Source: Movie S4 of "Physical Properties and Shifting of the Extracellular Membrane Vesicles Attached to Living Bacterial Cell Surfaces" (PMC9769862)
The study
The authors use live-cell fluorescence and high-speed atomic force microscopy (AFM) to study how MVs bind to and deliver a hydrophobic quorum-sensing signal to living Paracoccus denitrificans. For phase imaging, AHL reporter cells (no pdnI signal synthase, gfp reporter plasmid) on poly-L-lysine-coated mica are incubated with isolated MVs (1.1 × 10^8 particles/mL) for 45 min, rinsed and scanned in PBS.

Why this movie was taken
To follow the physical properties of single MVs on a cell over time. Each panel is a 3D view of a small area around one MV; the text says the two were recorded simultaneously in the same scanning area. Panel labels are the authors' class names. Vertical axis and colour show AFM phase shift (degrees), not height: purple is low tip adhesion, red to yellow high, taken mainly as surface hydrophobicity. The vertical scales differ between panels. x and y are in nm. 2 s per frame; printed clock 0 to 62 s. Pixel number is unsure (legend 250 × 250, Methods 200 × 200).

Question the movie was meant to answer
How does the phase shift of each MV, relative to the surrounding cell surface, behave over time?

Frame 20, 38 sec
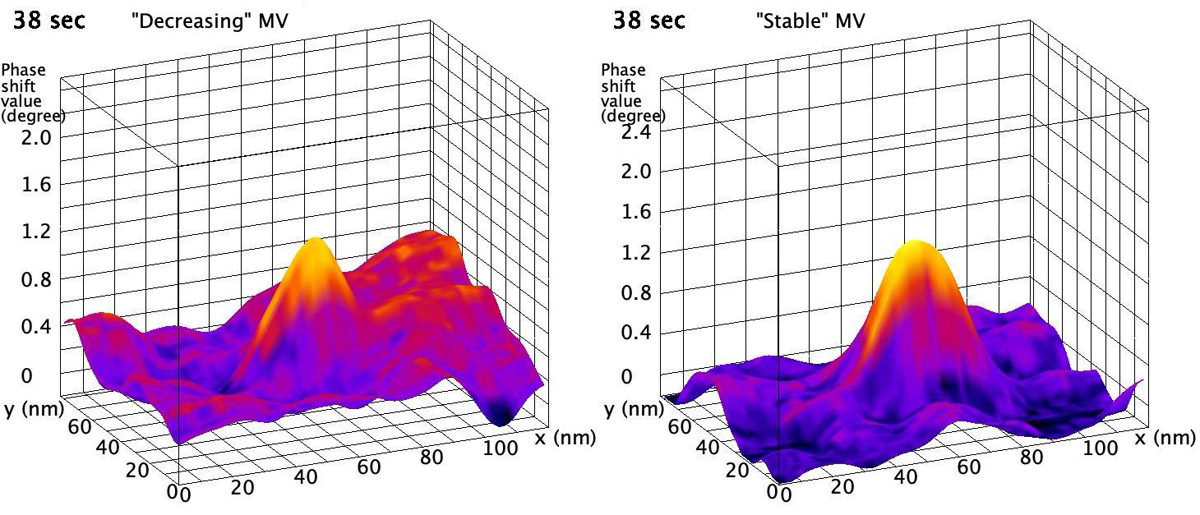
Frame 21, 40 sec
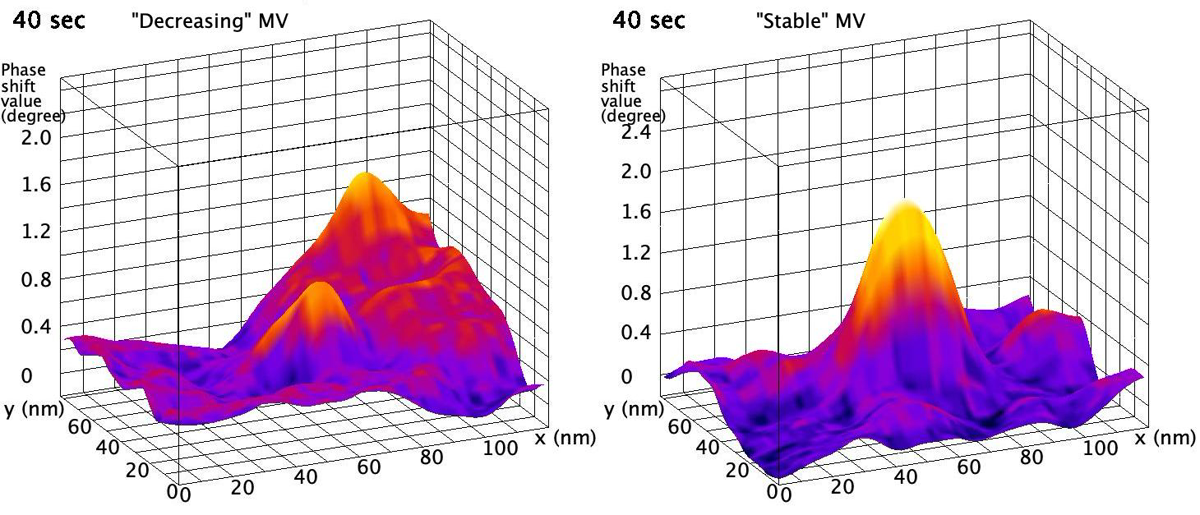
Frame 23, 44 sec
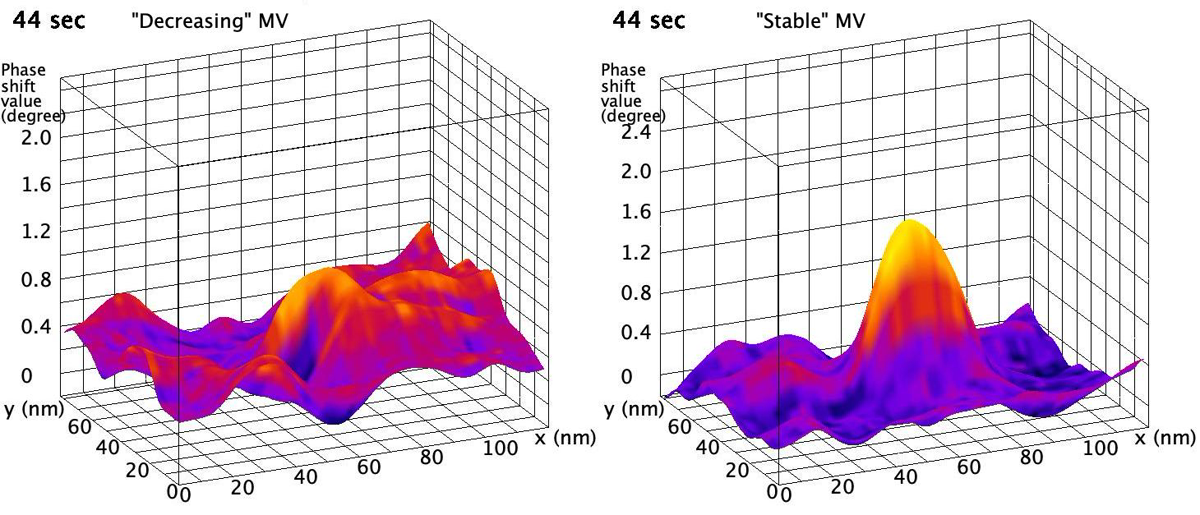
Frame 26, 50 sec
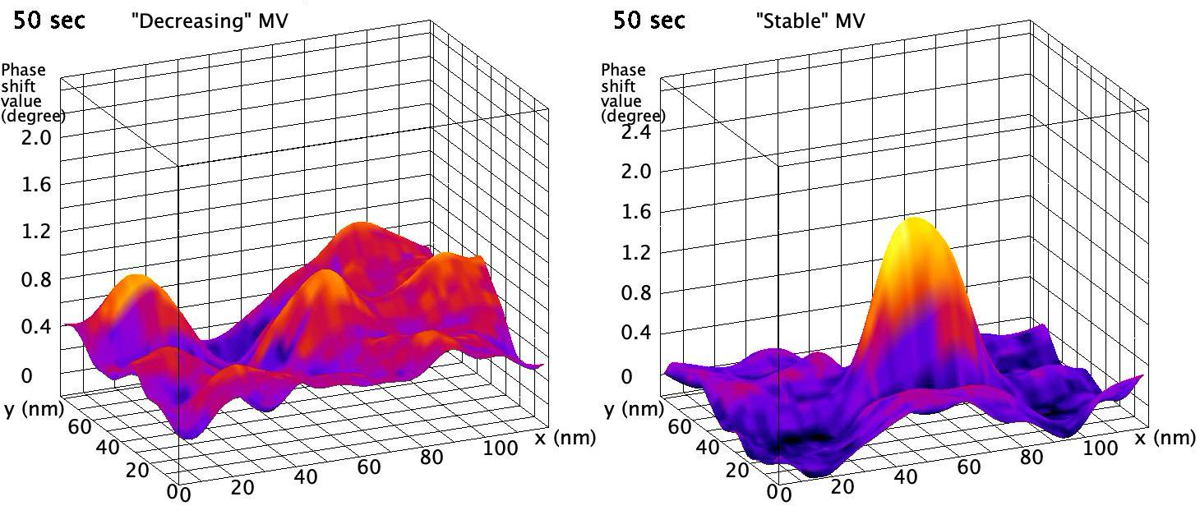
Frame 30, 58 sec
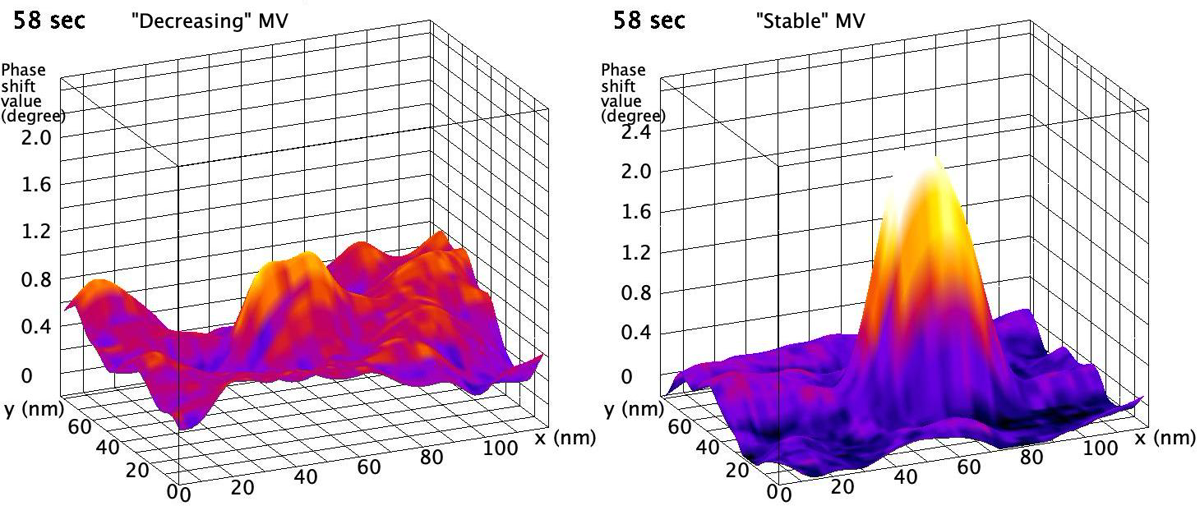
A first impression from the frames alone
The vesicle fades by intermittent collapse and recovery, not by smooth decay. Seen: the MV holds a strong peak to 30 s, nearly merges with its surround at 32 s and recovers nearly to its 30 s level by 36 s. It collapses again at 40 s, rebounds at 42 and 48 s, then is low at 50-56 s, partly returns at 58-60 s and is almost lost at 62 s. Recoveries become smaller and low scans more common. Inference: this resembles switching between a distinct and a host-like state, with the host-like state increasingly favoured. Reversible flattening, a flickering membrane contact such as hemifusion, or partial displacement by the tip could do this. One-way loss of hydrophobic cargo cannot explain the rebounds alone. The class name describes only the net trend.

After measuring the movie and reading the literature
Vesicle fades once; rebounds resemble ordinary scan scatter
One membrane vesicle on one bacterium loses its sticky signal over about half a minute, and the jumps that make it seem to collapse and recover are similar in size to the scatter of other spots of similar brightness in the same scans.

The evidence is one fading vesicle in one event, and the decisive raw phase and height records are not available. The first reader saw its phase peak fade in fits and starts and proposed switching between a distinct and a host-like state. The pattern is visible in Movie S4: low at 32 s, back up by 36 s, up again at 48 s.

Movie S3 is the flat phase view of the same scans, one frame out of step with S4, so it confirms the values but is not a repeat. Measured there against its surroundings, the vesicle averages 107 grey units to 30 s and 46 afterwards. The loss is real. After 32 s its scatter is 13 units with a largest rise of 34. Six other spots of similar brightness scatter by 9 to 17; three of the six make a larger rise and two of six rise more in total. A smooth fall leaves no scan-to-scan memory, and a two-state model that may return finds no returns. Simulated full-height switching would usually have been detected.

Three results go the other way. If scatter shrinks in proportion to brightness, rebounds this size should be uncommon (P 0.0-0.3); at noise of 8 units they essentially never occur. Empty sites are also quieter, SD 7. And before the fade the vesicle made one rise of 54 units, above either bright spot's largest. Small flicker therefore remains possible. Nor do the data establish a smooth decline: a ramp, an exponential and a step fit almost equally well.

The cause of the scatter is untested. In low scans the spot often covers one to three scan lines, but movement between scans does not predict low values. All vesicles do not dim together, which argues against a tip or display change.

The source paper shows this vesicle's height staying tall at 30, 40 and 50 s while phase falls, against flattening. Its nine fading vesicles, nine of nine, show one fall and then a noisy plateau for minutes, and the text calls the loss irreversible. It does not discuss rebounds, and its 30 s slopes average them away. Fusion with outflow of hydrophobic material (Fig. 6) is the authors' inference, untested here.

Verdict: rebounds are seen, but in this one event they do not stand clear of matched scatter and do not contradict one-way loss. Searches found no report of such switching on bacteria; without a sound effect, that absence is not novelty.

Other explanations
1. Reversible switching (first reader), about 10%. For: rebounds at 36 and 48 s; excess over brightness-scaled noise. Against: no returns in the two-state fit; matched spots scatter as much; full-height switching would usually show. Small or sub-scan flicker is untested.
2. One abrupt step at 32 s plus noise: BIC 184.2 against 180.7 for onset-exponential. Also one-way; not separable, and counted within the best account.
3. Tip partly missing the vesicle in single low scans, about 10% as the main source of dips. For: narrow spots. Against: movement correlation has the wrong sign; height stays tall at the 3 later published times.
4. Reversible flattening, about 3%. Against: Fig. 4D height stays a tall peak at 30, 40 and 50 s. Heights in the rebound scans are unpublished.
5. Whole-frame tip or gain change, about 2%. Against: residual correlations between vesicles 0.01, -0.13, -0.14.

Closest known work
PMC9769862 (source, opened): nearest; same vesicle, net one-way loss, jagged traces in print. Left over: only the scan-level rebounds, which are not discussed there. PMC10037094 (opened, passages): the group's review of single-vesicle phase heterogeneity; no switching in passages read. PMC10755748, PMC3514886, PMC5352705 (abstract openings only): fusogenic liposomes on bacteria and hemifusion in synaptic systems; not evidence for this case. Kikuchi et al. 2020 was not opened.

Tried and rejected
S4 silhouette alone: rejected as a contrast; S3 used instead. Comparing only with two bright spots: insufficient since scatter may scale with brightness, so I added brightness-matched spots, which agree, and scaled-noise simulations, which disagree. Colour inversion has median residual 14 RGB units; grey units are not calibrated to degrees. Chosen empty sites averaged 17 (SD 13), random ones 6.8; late vesicle values are above the latter. Fitting dwell times: not attempted, 16 scans are too few. Common tip change: rejected. S1 opened but not measured: it is topography of another recording.

